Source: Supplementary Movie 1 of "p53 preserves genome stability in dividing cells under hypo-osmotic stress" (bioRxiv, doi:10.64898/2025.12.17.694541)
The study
The authors culture human RPE-1 cells (hTERT-immortalized, near-diploid) in diluted medium for up to three days and ask how lasting hypo-osmotic stress affects growth, division, the nucleus and activity of the transcription factor p53.

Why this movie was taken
It follows a single cell under hypo-osmotic stress (label Hypo; in most experiments 1:1 medium to water, about 136 mmol/kg versus about 300 for normal medium), for comparison with other cells filmed the same way. The cell sits on a fibronectin-coated circular micropattern (design area 8000 µm²). Top panel: transmitted-light (phase-contrast) image in grey with H2B-mScarlet, a histone label marking chromatin/nucleus, in red. Bottom panel: p53RE in green, a p53 activity reporter in which a p53 response element from the p21 promoter drives nuclear-targeted mNeonGreen carrying a degron. One frame every 10 min for 72 h; printed clock in h:min:s. Scale bar 50 µm.

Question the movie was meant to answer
How do the cell, its nucleus and the p53 reporter signal behave over 72 h in hypo-osmotic medium?

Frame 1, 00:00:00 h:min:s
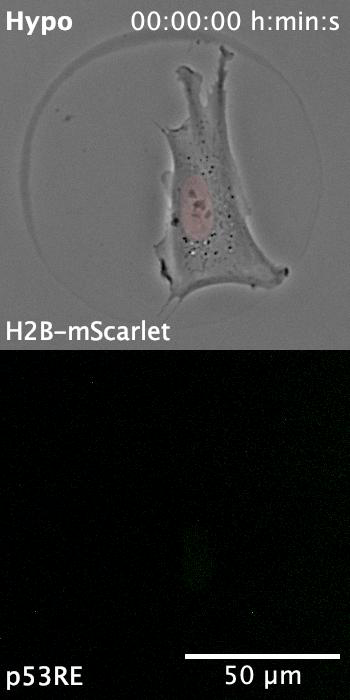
This is a single interphase RPE-1 cell, an epithelial line with intact p53, confined to an adhesive fibronectin island. The cell covers only part of the disc: it grips at a few corners and narrow protrusions, with smooth concave edges between them, as expected when contractile actomyosin pulls between adhesion sites. The nucleus, marked by H2B-mScarlet, is a smooth oval about 20 by 10 µm, elongated along the cell's long axis. Its chromatin is uncondensed and several phase-dense nucleoli are visible, so the cell is not in mitosis. Dark and bright granules around the nucleus are probably lipid droplets, lysosomes or other vesicles.

In dilute medium, water enters by osmosis. Other mammalian cells typically swell, then recover much of their volume within minutes to an hour by releasing ions and organic osmolytes. This movie asks what happens when the stress lasts for days. p53 is normally kept low by MDM2-driven degradation; when stabilized, it activates genes such as p21, which can halt the cycle. Because the p53RE reporter carries a degron, its signal follows fairly recent transcription.

Here p53RE is barely above background in the nucleus, so p53 output starts low. The cell shows no gross blebbing or rounding, but one frame cannot show whether it has already swollen or adapted.

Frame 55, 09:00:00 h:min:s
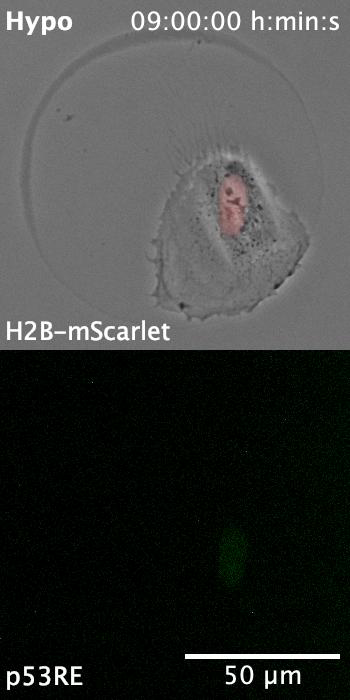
The cell stays in interphase and becomes strongly motile. For about three hours it holds nearly the same place, reshaping its corners and protrusions. A tip then reaches the island's edge by about 3.5–4 h, the rear lets go by 4.5 h, and the cell spreads a thin lamella along that border by 6 h, probably driven by branched actin. By 9 h it has turned back with a broad front facing the opposite side, trailing retraction fibres. The nucleus travels with it. Lasting dilution therefore has not blocked adhesion turnover or polarity. Phase-bright, vacuole-like bodies present from about 1 h are gone by 4.5 h; they could be macropinosomes or water-filled membrane dilations.

The nucleus does not keep swelling: its outline widens slightly to about 190 µm² at 3 h, then narrows to about 150 µm² by 6 h as the cell relocates. Loss of water or a rounder, thicker nucleus could each explain this. p53RE is flat until 4.5 h and doubles in a single step just before 5 h. The cell-free background doubles in the same step and H2B-mScarlet rises too, far faster than a reporter would normally accumulate, so this is mainly an imaging change and does not show p53 activation.

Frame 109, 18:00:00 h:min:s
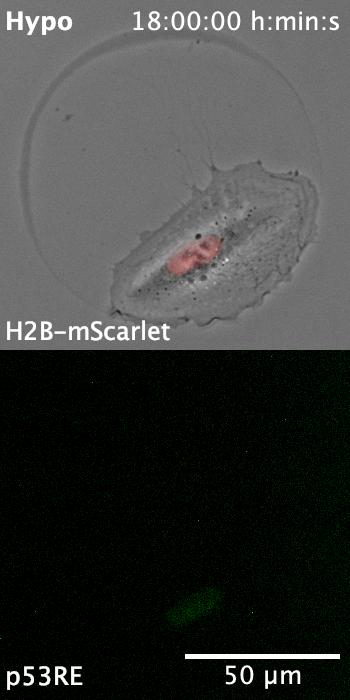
The cell keeps migrating in interphase, making a full round trip across the fibronectin island. It swings its axis by 10.5 h, ruffles at a new front by 12 h, stretches across the disc by 13.5 h and spreads along the far border by 15 h. It has turned back by 16.5 h, with strong ruffles ahead and the nucleus and retraction fibres behind, and by 18 h it lies along the original side. Probably the front stalls at the non-adhesive border and Rac-driven actin assembly restarts elsewhere. The nucleus repeatedly aligns with the cell's long axis, consistent with cytoskeletal forces orienting it.

The nucleus becomes more compact in outline, from about 150 µm² at 9–12 h to about 135 µm² at 18 h, the opposite of lasting swelling and not the enlargement expected of a cell growing toward division. p53RE dims from about 10 h to 13.5 h and then recovers to about its 9 h level. The cell-free background dims and recovers with it, and H2B-mScarlet follows more weakly, while the nucleus hardly changes shape during the dimming. Imaging variation explains this better than nuclear thickness or p53, so p53 activation is not evident. A few larger dark perinuclear granules by 16.5–18 h may be lipid droplets or lysosomes.

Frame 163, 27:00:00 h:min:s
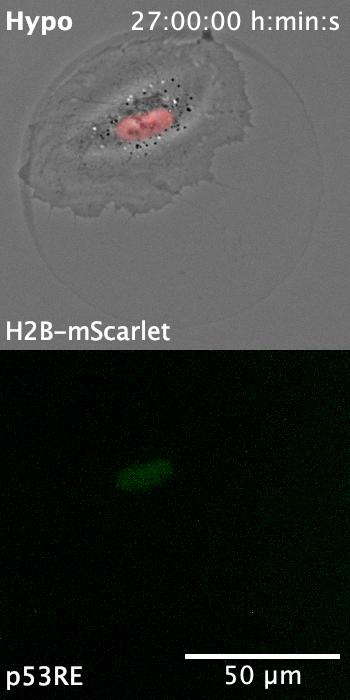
The cell now shuttles across its fibronectin island more regularly, crossing about every 3 h: it reaches the far border by 21 h, is back by 24 h and has crossed again by 27 h. In each crossing (19.5, 22.5 and 25.5 h) a broad ruffling lamella leads, and the nucleus sits near the narrowing rear, where retraction fibres mark released adhesions. Probably Rac-driven actin assembly pushes the front and myosin contraction pulls in the rear, with polarity reversing when the front meets the non-adhesive border. Motility after a day of dilution is thus at least as vigorous as before.

The nucleus stays an oval of about 20 by 9 µm, near 135 µm² throughout, so it neither swells nor enlarges as a nucleus preparing to divide usually would. Dark granules gather around it, more numerous by 24–27 h; they are probably lipid droplets or lysosomes, perhaps a sign of altered metabolism. p53RE drifts up by about 40%, but H2B-mScarlet and the background rise by similar fractions, so p53 output is not clearly rising. No mitosis is seen by 27 h, which hints at a long or stalled cycle. Some RPE-1 cells enter a p21-high arrest even unperturbed (PMC5364389), so one cell cannot tie this to dilution.

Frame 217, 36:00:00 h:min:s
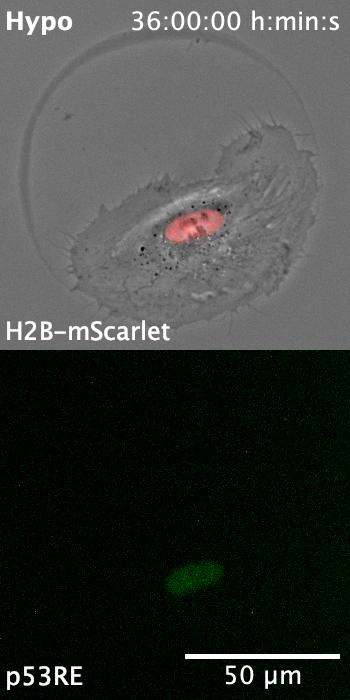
The cell makes one more crossing, then breaks its roughly 3 h shuttle and stays along the opposite side of the fibronectin island. At 28.5 h the lamella leads and the nucleus sits in the narrow rear; by 30 h the front has reached the border and is spreading along it. From 31.5 to 36 h the cell reshapes there without another crossing. By 34.5 h its inner edge is drawn into a straight, phase-bright ridge beside the nucleus, probably thick cytoplasm along a contractile actomyosin arc. At 36 h this edge has loosened and an inward-facing lobe has spread, but polarity has not clearly reversed. Adhesion and actin dynamics clearly remain active.

The nucleus turns across the cell at 30 h, then realigns with its long axis, keeping its size and prominent nucleoli. p53RE stays low, at most slightly brighter at 34.5–36 h. There is still no sign of mitosis, strengthening the case for cell-cycle delay, though without strong p53 output. Perinuclear granules persist.

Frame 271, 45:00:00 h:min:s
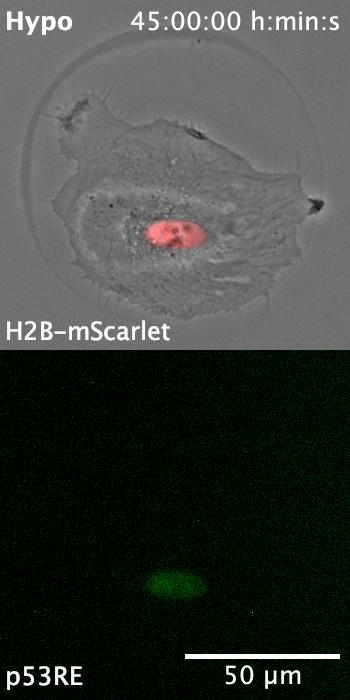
The cell spends about seven hours probing from one side of the fibronectin island before it commits. From 36 to 42 h its inner edge repeatedly extends small lobes, ruffling at 39 h and pulling back by 40.5 h, while the phase-bright ridge beside the nucleus persists; its loosening at 36 h was only temporary. This probably reflects actin-driven protrusion competing with a contractile actomyosin arc. At about 43:20 the ridge fades and a broad lamella spreads from the inner edge. A bright ridge appears along the opposite, outer edge at 43:30 but is gone by 44:00, while an inner ridge re-forms beside the nucleus and weakens again only by 45 h. Contraction therefore flickers between the two sides; the rear has not lastingly moved. By 45 h the cell is spread widely behind an advancing lamella, with ruffles at its corners, but the nucleus has not crossed.

The dark granules, still abundant at 40.5 h, are sparse by 45 h. They may have been consumed, dispersed or moved out of focus, so they do not show steadily worsening metabolic stress. The nucleus tilts briefly at 43.5 h and broadens only slightly as the cell spreads. p53RE stays low and essentially flat relative to its background, and no mitosis is seen.

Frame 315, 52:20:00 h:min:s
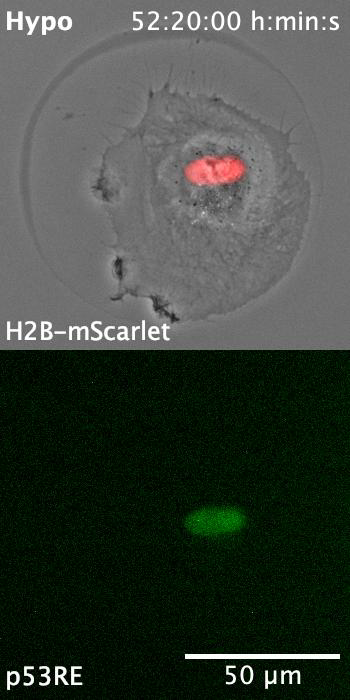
The cell abandons straight crossings and swings its polarity around the fibronectin island. It spreads across the disc by 47:30, reaches the far border by 48:40, then extends sideways. By 52:20 it is compact and rounder along another side, leaving retraction fibres and dark, folded remnants of released edges. Bright ridges flank the nucleus from 48:40 to 51:10, probably contractile actomyosin arcs.

The nucleus turns by roughly half a revolution, slowly to 49:50 and then faster. The granule cluster moves around it in the same sense, suggesting that the nucleus and perinuclear cytoplasm turn together, perhaps driven by cortical flow or dynein pulling on microtubules; in patterned glioma cells both actomyosin and microtubule-dynein forces can move the nucleus (PMC3972233). The granules are abundant again by 47:30, so their sparseness at 45 h was probably dispersal or focus, not consumption.

p53RE is steady until 51:50, halves by 52:10 and then more than triples within ten minutes at 52:20. The cell-free background and H2B-mScarlet fall and jump in the same frames, so this is an imaging fluctuation, much too fast and too widely shared to be p53 activation. The nucleus keeps its size, slightly indented at 52:20, and no mitosis is seen.

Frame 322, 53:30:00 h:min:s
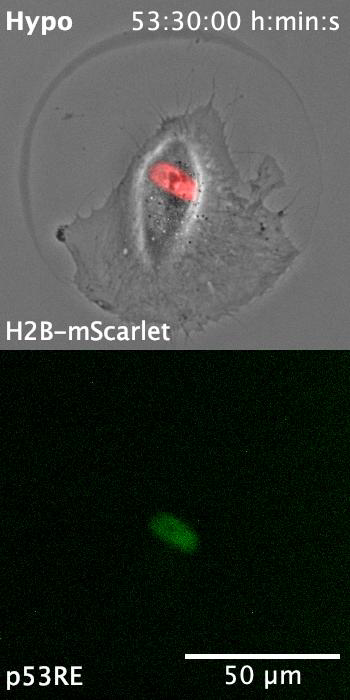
The cell draws its thick perinuclear cytoplasm into a narrow spindle while spreading a broad fan along one side of the fibronectin island. A lobe reaches toward the opposite border at 52:30 but is pulled to a point within ten minutes. Smaller protrusions follow, and that end stays tapered with retraction fibres. The bright ridge beside the nucleus strengthens and, by 53:30, a pair encloses the nucleus and granules. This suggests actomyosin bundles squeezing the cell body from both sides, although cytoplasmic thickness alone could brighten these edges.

The nucleus lies across this new axis until 53:10, then tilts about 35° toward it in 20 minutes and shifts sideways. It shortens from about 20 to 17 µm and its outline shrinks by nearly a fifth, as expected if the narrowing cytoplasm pushes on it and makes it thicker. Granules lie mostly between nucleus and fan, consistent with a rear-positioned nucleus, but no crossing has begun.

p53RE dips at 52:30 and returns close to its 52:20 level by 53:30, in step with the background. H2B-mScarlet is also bright while the nucleus is squeezed, so imaging variation and a thicker nucleus explain the signal without a change in p53 output. The cell remains in interphase.

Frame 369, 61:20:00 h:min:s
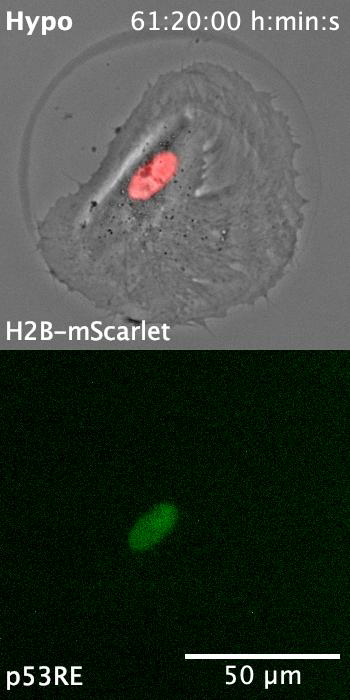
The cell gives up its narrow spindle form and spreads over most of the fibronectin island, so lasting dilution has not exhausted its adhesive or protrusive capacity. The squeeze first finishes its work on the nucleus, which aligns with the spindle by 54:00. As the paired ridges open into one arc by 54:50, the nucleus swings back by nearly 90° within an hour and lies under that arc, regaining its length of about 20 µm, so its deformation was reversible and depended on the enclosing ridges.

The tapered end then broadens and by 56:10 a lamella spans the disc. The ridge is faint at 57:20, when spreading is wide, but strong again by 58:40, and a second one briefly encloses the cell body on its other side around 59:30. The pair has resolved to one by 60:00, and at 61:20 it runs straight beside the nucleus while a broad fan holds the opposite border. Contraction along one flank probably resists protrusion elsewhere, stabilizing a polarized shape without a full relocation of the cell. Toothed folds over the fan may be dorsal ruffles or buckled membrane.

p53RE repeatedly collapses and rebounds within ten minutes, as at 54:50 and again at 58:00, always with its background and H2B-mScarlet. These are imaging fluctuations, with no sustained rise between them. One nucleus remains, so no division has been completed.

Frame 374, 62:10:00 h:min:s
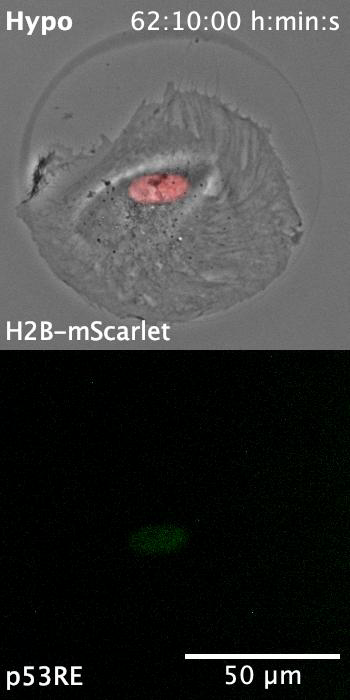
The cell reorients its contractile side without leaving its place on the fibronectin island. The perinuclear ridge swings and bends from a straight bar into an arch over the nucleus. The nucleus turns about 37° in the same sense over 50 minutes, at a fairly even pace with its largest step by 61:50, and stays nearly parallel to the ridge. This coupling suggests that the contractile arc, or the cytoplasmic flow it drives, carries the nucleus; dynein pulling on microtubules could contribute. Meanwhile, one lobe reaches the island's border at 61:30 and then withdraws, leaving fine retraction fibres and a radially folded lamella, while the opposite side keeps its broad, rounded front. A thin protrusion beyond the ridge appears at 61:40, is gone ten minutes later and re-forms by 62:10 with a dark, folded tip, so that flank is still probing.

p53RE falls, rebounds within ten minutes and falls again together with its background, which points to imaging variation rather than changing p53 output. The cell remains in interphase.

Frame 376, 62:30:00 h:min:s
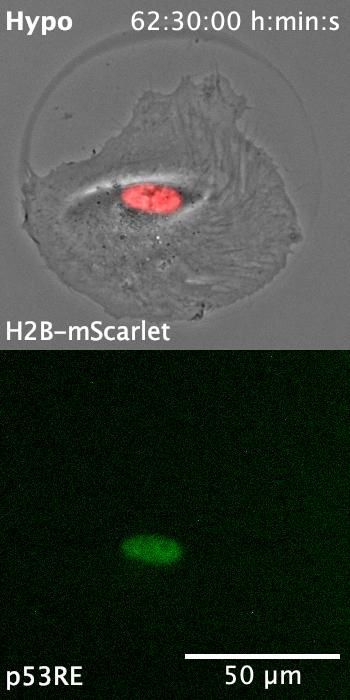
The cell turns its probing flank into spreading lamella. The folded protrusion beyond the perinuclear ridge flattens against the island's border by 62:20, and a smooth concave edge now spans from that anchor to the next lobe, as expected for a contractile rim pulling between adhesions. By 62:30 the neighbouring lobe, which had withdrawn earlier, pushes out again with a ruffling tip, probably through renewed branched-actin assembly, but it stops short of the border.

The ridge sharpens and flattens over the nucleus, and a second, shorter one strengthens on its other side by 62:20. The nucleus tilts another 12° and shifts about 4 µm inward, again following the ridge, while granules pack more tightly beside it. This supports the idea that contractile arcs or cytoplasmic flow move the nucleus and surrounding cytoplasm together.

p53RE brightens in both steps, but the background and H2B-mScarlet rise too, so p53 activation is not established. The nucleus remains in interphase.

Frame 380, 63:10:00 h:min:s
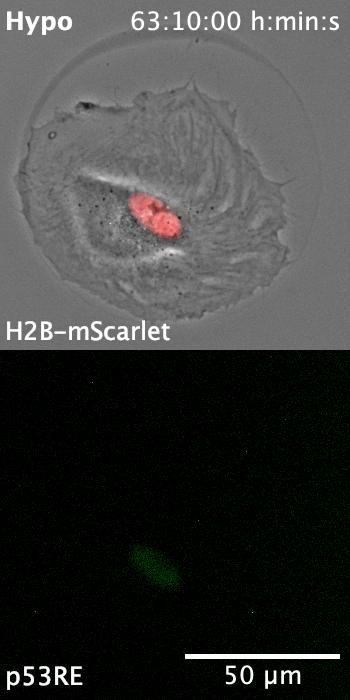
The cell fills the gap between two anchors with lamella, so its fibronectin contact becomes broader and rounder. The inward lobe first narrows to a point by 62:40 and stays tapered until 63:00. Meanwhile the neighbouring flank advances, its rim repeatedly folding up as a dark ruffle, and by 63:10 the concave edge is nearly gone. Branched-actin protrusion has probably overcome the contractile rim there.

The nucleus turns about 30°, mostly between 62:40 and 63:00, and is slightly notched on one side at 63:10. The ridge beside it fades at 62:50–63:00, then re-forms at a shallower tilt than the nucleus. This weakens the earlier idea that the ridge simply carries the nucleus; cytoplasmic flow or microtubule forces may contribute more. The short opposing ridge disappears by 62:40 and another forms farther out, leaving the granules in a wider wedge of perinuclear cytoplasm.

p53RE swings down, up and down with its background, so no change in p53 output is established. The cell remains in interphase.

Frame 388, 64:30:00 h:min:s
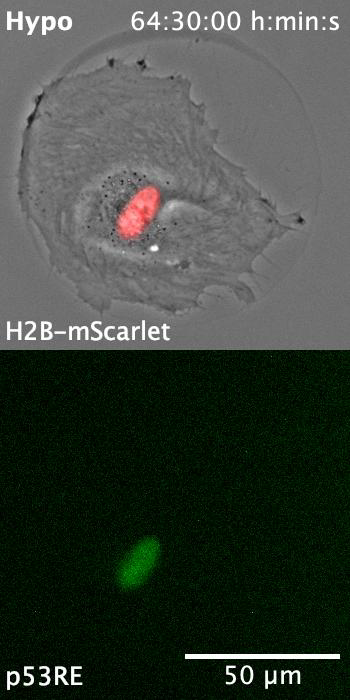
The cell swings its whole interior around while shifting its spread along the fibronectin island. The nucleus turns about 80° in 80 minutes, fastest in the last ten. The perinuclear ridge pivots the same way at first, steepening by 63:40 and bending into a hook by 63:50. It then shortens and fades to a small arch by 64:30, yet the nucleus keeps turning. The granules also move around the nucleus. This joint turning fits a circulating cytoplasmic or cortical actin flow that carries nucleus and vesicles, with microtubule forces possibly helping, better than a ridge acting as the sole lever.

Meanwhile, one flank pushes out dark, folded ruffles and reaches the island's border. The adjoining edge pulls in from 63:50, becoming concave and leaving a tapered corner with fibres, consistent with active protrusion and contractile withdrawal side by side.

The nuclear notch disappears by 63:20, so that deformation was reversible. p53RE repeatedly brightens and dims with its background, giving no evidence of changed p53 output; the nucleus remains in interphase.

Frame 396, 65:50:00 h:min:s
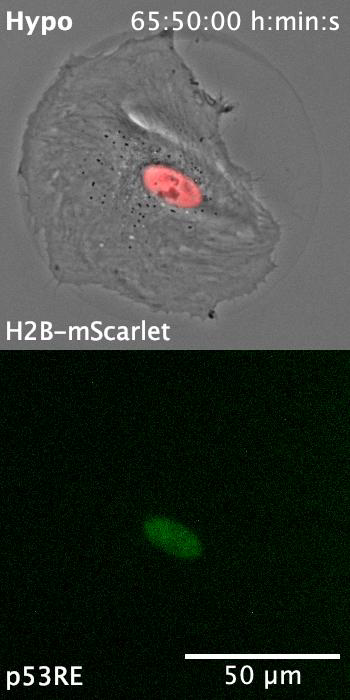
The cell moves from turning its interior to a front-rear layout, spreading along the fibronectin island's border while its free edge tightens into a nearly straight chord between two anchors. The nucleus turns about 90°: roughly 65° by 65:00, then more slowly until it lies nearly parallel to that edge, about 13 µm from where it began. The fastest turning happens after the old arch has faded and before a new ridge is distinct at 65:10, further evidence that a ridge is not the sole lever. That ridge strengthens by 65:50 between the nucleus and the free edge, probably a contractile actomyosin arc marking a new rear. Dark ruffles at the upper anchor show it is still active.

The granules loosen from a tight perinuclear ring into a wide scatter, mostly away from the free edge, as expected if thick cytoplasm is spreading and thinning there. A phase-bright body beside the nucleus is gone by 65:00, possibly a macropinosome or vacuole.

p53RE dims modestly with its background, so no change in p53 output is established. Interphase continues, with clear nucleoli.

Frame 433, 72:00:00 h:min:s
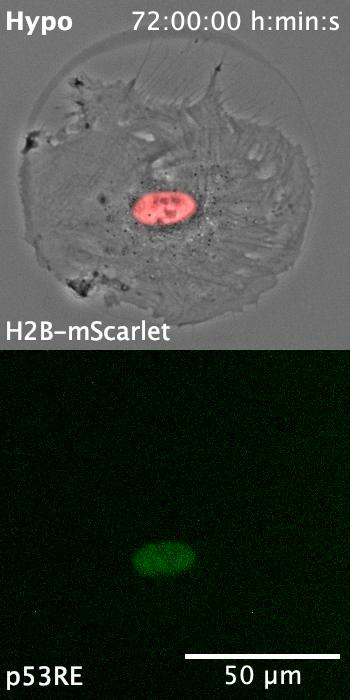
The cell abandons the straight-chord layout and circulates around its fibronectin island. The lamella fills the gap behind the free edge by 67:50 while adhesions release elsewhere. The vacated sector then moves steadily around the disc in one sense, leaving retraction fibres at 70:00 and 72:00, so the front-rear layout at 65:50 was only a passing phase. Probably actin-driven protrusion advances along the border on one flank while contraction withdraws the other. Bright ridges meet in a V around the nucleus at 67:50 and lie toward the vacated sector by 69:00–70:00, as expected for contractile rear arcs; they largely dissolve as the cell spreads widely by 72:00.

The nucleus turns with the cell, by nearly one full revolution in six hours and in the same sense as the moving gap, mostly after 67:50 and with only brief reversals. This suggests that the nucleus and cell edge are carried by one rotating cytoskeletal polarity. Its outline shrinks to about 140 µm² when ridges press on it and widens to about 175 µm² as the cell flattens at 72 h, when it is a smooth oval of about 21 by 11 µm, close to its starting size. The large dark granules give way to finer ones after 67:50, perhaps through dispersal or turnover.

p53RE shows no sustained rise, and one interphase nucleus remains. The cell thus ends motile and undivided, strongly suggesting delayed or arrested cycling without strong p53 activation.

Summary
An RPE-1 cell confined to a fibronectin island stays in interphase and motile through 72 h in dilute medium. Its movement probably reflects actin-driven protrusion at the front, contractile arcs at the rear and continual adhesion turnover. After early reshaping, the cell crosses the disc by 6 h and shuttles until about 30 h, with crossings about every 3 h from 18 h on. It then lingers on one side until about 43:20, crosses again by 48:40 and swings sideways. At 53:30 its cell body is squeezed into a spindle, and by 61:20 it covers most of the disc. From 61:20 to 72 h its nucleus makes about one and a half turns in one sense, and after 65:50 the whole cell circulates around the island in that same sense. The nucleus is deformed briefly (53:30, 63:10) but ends at about 21 by 11 µm.

p53RE looks several times brighter at the end than at 0 h, but most of this is shared with the cell-free background and with H2B-mScarlet. The step near 5 h, the dimming at 10–13.5 h and the large swings after 52 h all appear in the background as well.

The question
The movie answers this partly. The cell stays alive, migratory and undivided, which strongly suggests delayed or arrested cycling (0–72 h, one interphase nucleus). Its nucleus does not swell lastingly: the projected area falls from about 185 µm² in the first 4 h to about 135 µm² at 18–42 h, then partly recovers as the cell spreads, although volume cannot be measured. p53RE at most roughly doubles relative to its background, and its ratio to H2B-mScarlet changes little, so a small p53 rise is possible but not established.

A second hypo-treated cell from the study gives a useful comparison. Until about 29 h its p53RE follows nearly the same course, including the step near 5 h. It then divides at about 30 h, and p53RE in a daughter becomes up to about five times brighter than in this cell by 42–50 h. Dilution alone therefore does not bring strong p53 output within 72 h in this undivided cell, and passage through mitosis may be the missing trigger. In the isotonic comparison the starting cell divides repeatedly. One non-dividing cell still cannot show that dilution stopped its cycle, because even unperturbed RPE-1 cultures contain some p21-high, arrested cells (PMC5364389).

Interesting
First, the cell's spread rises from about a quarter of the island to about three quarters (0 versus 72 h), with no matching growth of the nuclear outline. This could mean growth without division, or merely flattening. The spreading is certain; growth is a guess. Measuring cell volume and dry mass, with nuclear volume, would separate them.

Second, strong p53RE appears in the daughters of the divided cell but not here. My guess is that something about mitosis or the new nuclei activates p53. I am confident of the contrast between these two cells, but not of its generality. Blocking mitotic entry in many hypo-treated cells, with an illumination standard in every frame, would test it.

Third, migration changes from straight shuttling (18–30 h) to circling (after 65:50), and the nucleus turns with surrounding granules even when the neighbouring ridge fades (63:10–65:00). This suggests rotating cytoplasm or microtubule forces rather than a ridge acting as the sole lever; in patterned glioma cells actomyosin and dynein contribute differently in different lines (PMC3972233). I am confident of the joint turning, but unsure of the driver. Imaging actin, microtubules and the centrosome, then inhibiting dynein, myosin or nuclear–cytoskeletal linkers, could distinguish these.

